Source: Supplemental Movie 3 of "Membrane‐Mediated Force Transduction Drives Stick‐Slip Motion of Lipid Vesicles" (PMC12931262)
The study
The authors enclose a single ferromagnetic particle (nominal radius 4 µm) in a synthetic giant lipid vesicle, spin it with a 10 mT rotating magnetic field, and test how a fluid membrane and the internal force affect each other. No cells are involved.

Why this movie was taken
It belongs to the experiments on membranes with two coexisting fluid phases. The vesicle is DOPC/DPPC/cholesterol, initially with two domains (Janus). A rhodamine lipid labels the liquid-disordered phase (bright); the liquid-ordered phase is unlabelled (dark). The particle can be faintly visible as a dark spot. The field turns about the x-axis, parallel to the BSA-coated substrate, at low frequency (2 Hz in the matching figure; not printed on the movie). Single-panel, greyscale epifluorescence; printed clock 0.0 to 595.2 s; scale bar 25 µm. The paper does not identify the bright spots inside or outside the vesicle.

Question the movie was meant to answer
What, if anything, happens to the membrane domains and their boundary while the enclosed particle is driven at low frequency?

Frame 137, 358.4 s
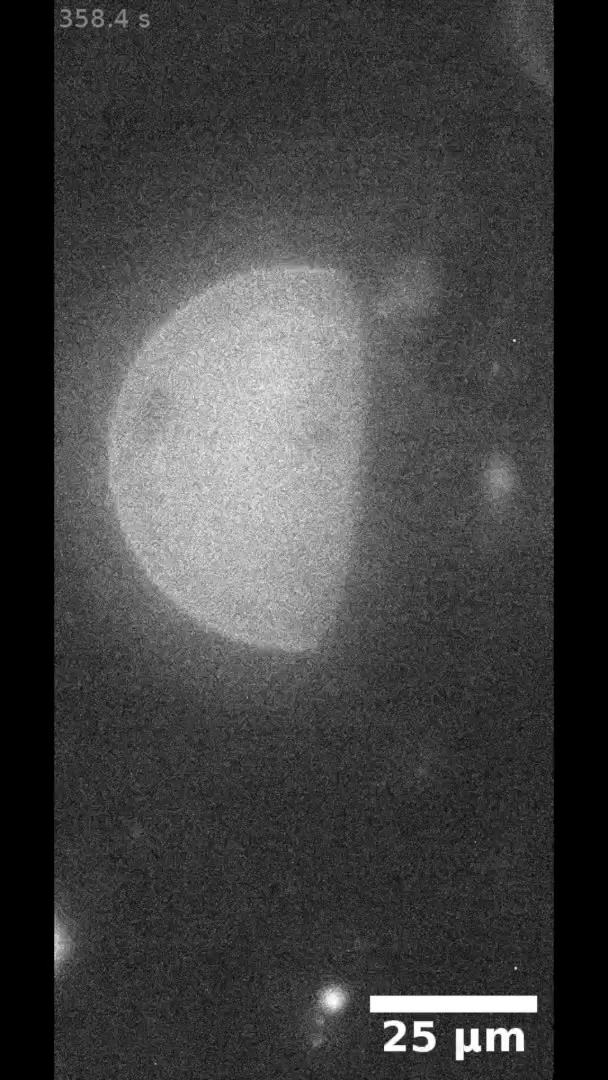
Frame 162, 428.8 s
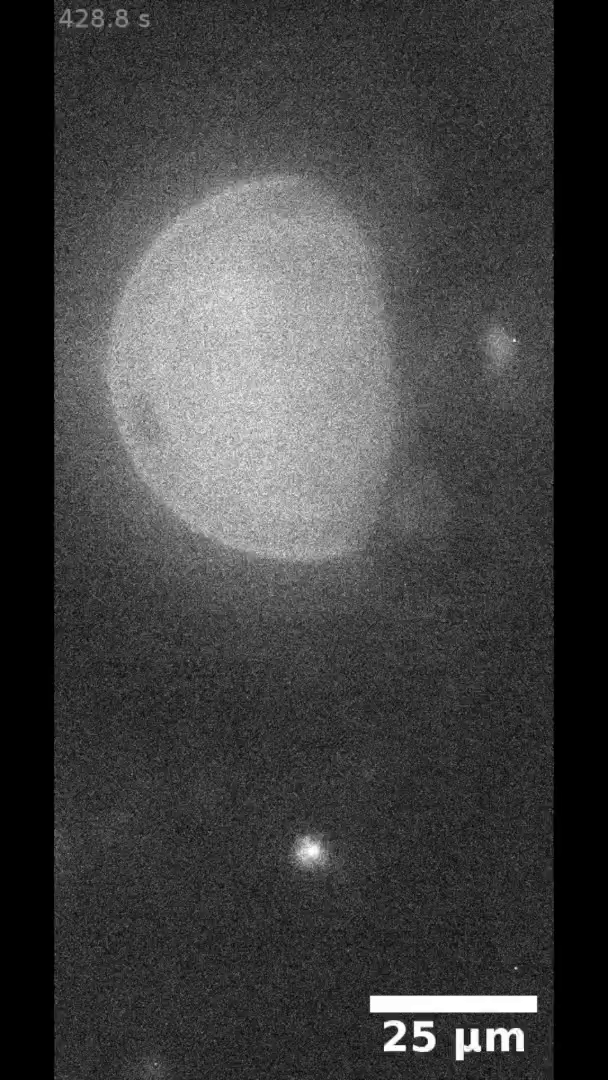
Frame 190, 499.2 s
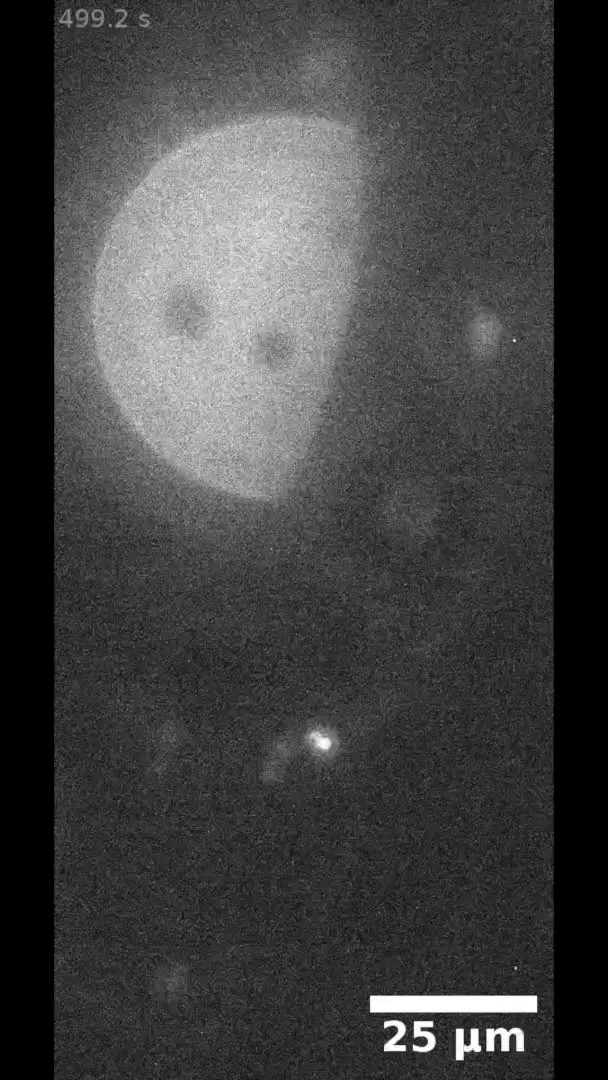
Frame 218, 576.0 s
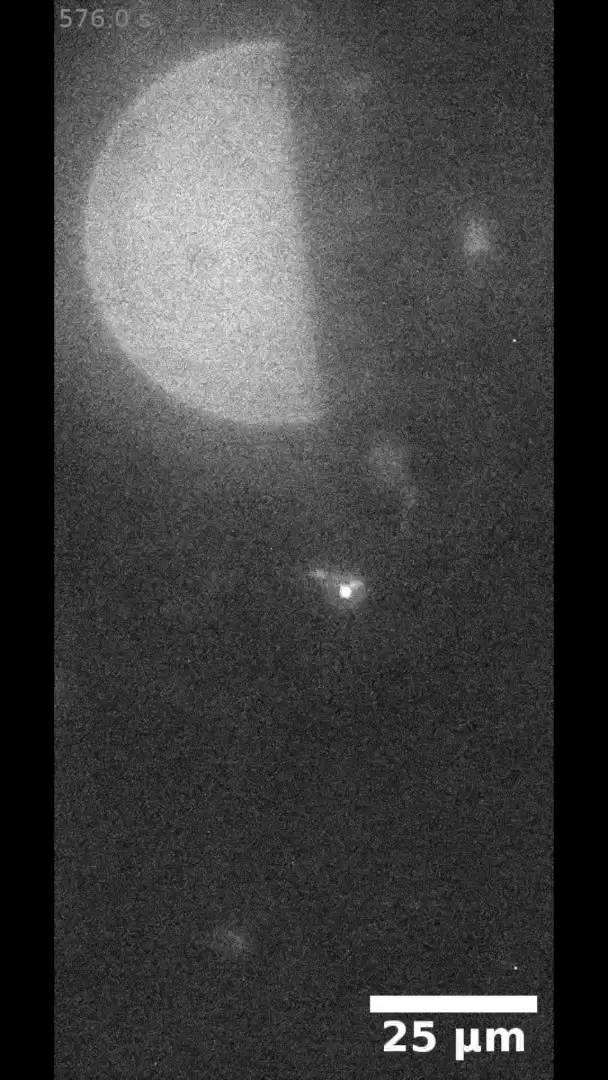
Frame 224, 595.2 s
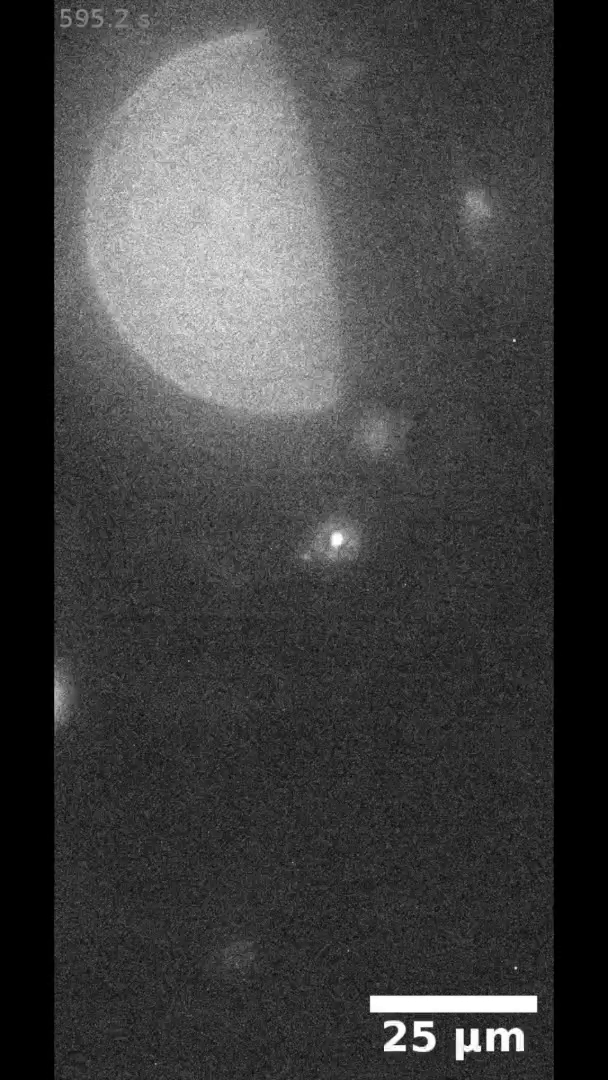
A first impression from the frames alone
A patch traces a nearly closed loop on the visible face, so the membrane has a vortex centre inside the view. Seen: the 6-7 µm patch moves forward, slows, veers to the labelled flank, moves backward relative to the vesicle (about 385-460 s), comes inward and goes forward again. It returns close to its 301 s position by about 506 s, then runs wider. Known: localized forcing of a closed fluid membrane can drive vortices with return flow beside the driven region. Inference: turning about an axis exactly parallel to the substrate would put the centre at the rim and show no return on the near face, so the local flow axis is probably inclined or the flow is a driven band with side vortices. The wider second lap may mean outward drift of the inclusion.

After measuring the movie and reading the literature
Membrane patch circles a vortex off the pole
In one lipid vesicle stirred from inside by a spinning magnetic bead, one dark membrane patch made one complete small loop in about 205 seconds and came back to within half a micrometre of its earlier position, while five neighbouring patches streamed past at other speeds, so the membrane flowed in a whirl whose centre lay inside the visible face.

A fluid membrane need not turn like a ball when stirred from inside; it can flow in whirls. The first reader noticed that one dark patch in the labelled half of this vesicle goes forward, turns to the flank, goes back and returns. That is correct, for one lap of one patch in one vesicle.

What caused the whirl's position is untested. The particle is not visible, the face in view is not settled, and the simple model tried falls short.

With repeated frames and vesicle drift removed, the patch, about 6 µm wide, is followed in every image from 243 to 570 s. It goes forward at about 0.4 µm/s, turns, moves backward from about 358 to 448 s, and at 506 s is 0.4 µm from its place at 301 s. In 8 of 8 tested frames of the backward leg it stays inside the rim.

Could the vesicle simply be turning about a tilted axis? The patch alone would allow it: its closed lap is a neat circle centred 45° out of the image plane. Its neighbours do not. Distances between patches change in 7 of 7 pairs, by 12-21°, where rigid pairs with realistic errors would change by 3-5°. Five of five equatorial tracks run at 1.0-1.6 µm/s about axes within 16° of the field axis. The domain does not turn with the patch either. Still, one tilted axis describes much of the velocity, and the equatorial tracks are short. The seen result is sheared flow around a centre inside the visible part of the labelled domain.

An evenly circling force would average to a belt centred on the pole. One-sided orbits in the model reach only 57-79°, against 45° measured. The domain's tilt toward the viewer, up to about 25° in mid-loop, contributes. No mirror whirl was seen on the sparsely marked dark side. The wider second lap needs no drifting inclusion.

The source paper already reports vortex-like defect paths and non-rigid flow in another vesicle; there the left defect swings once per particle pass, about every 4 s. Here the loop probably spans several orbits, judging by Movie S2. The paper uses this movie only for boundary alignment, as does Fig. S3B for another vesicle. A 2026 study tracked dark domains around four vortices in liposomes driven by an enclosed alga. What remains is a longer example in a two-phase vesicle, with an unexplained off-pole centre, not repeated in the 4 other movies opened.

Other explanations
1. Rigid rotation about an inclined axis (<5 %). For: the large patch alone fits it, and a joint tilted axis takes up much of the velocity. Against: 7 of 7 pair separations change beyond the rigid null; the domain boundary does not follow the patch.
2. Belt rotation about x, with the labelled domain merely tilted toward the viewer (about 15 %, as a large part of the cause). For: domain tilt rises from about 1° (243-269 s) to about 25° (422-448 s) and falls to 3-6° (538-563 s), and the loop centre moves toward the limb as it falls. Against: 24-32° of offset remains in the domain frame.
3. Far-face or different patch on the backward leg (<5 %). Against: tracked in every image; no rim crossing in 8 of 8 tested frames.
4. The patch is the particle (<5 %). Against: several dark patches are visible at once, they foreshorten at the limb, and the authors' particle circle at 70 s is not on the small dark patches of that panel. No bright-field channel exists to test it.
5. Drift, focus or repeated frames (<2 %). Against: vesicle-centred, repeats removed, loop about 30 times the jitter.

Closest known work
PMC12931262 (source, opened): same mechanism and same kind of vortex trace. Differs: single-phase DOPC, seconds long, swings once per particle pass, no complete minutes-long loop.
PMC13333194 (Chlamylipo, opened, passages read): nearest other paper. An alga inside a phase-separated liposome; tracked dark domains gave four membrane vortices, fitted by a two-point force model on a spherical membrane. Same: internal drive, domains as tracers, closed vortices. Differs: flagellar drive, many small domains, no Janus boundary, no fixed field axis.
Left as new: one complete multi-orbit lap with a measured off-pole centre inside one domain of a Janus vesicle. The searches gave nothing closer in open papers; classical vesicle shear-flow and point-force work was not opened.

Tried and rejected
Automatic circle search and unconstrained blob detection failed (radius up to 40 px too large; false hits on the boundary) and were replaced by a fixed-R arc fit and seeded tracking. Tracker points of the large patch before 243 s hug the mask edge and were discarded; B2 and S4 were trimmed to spans checked by eye; S3 (563-595 s) failed and was excluded.
Linking outside debris to find the substrate frame gave only two real short tracks (0.20 µm/s upward against 0.21-0.27 for the vesicle) and fixed camera pixels, so top or bottom could not be decided.
The one-sided orbiting-force model did not reach the measured centre.
The reader's outward drift of the inclusion is not supported: the path was as wide before the closed lap (colatitude 37° at 243 s, 35° at 570 s), and in the domain frame the second lap is no wider (56° then 52°).
A mirror vortex on the dark side was looked for and not seen: spots there go forward sharp and backward blurred, and one stays at the right pole.

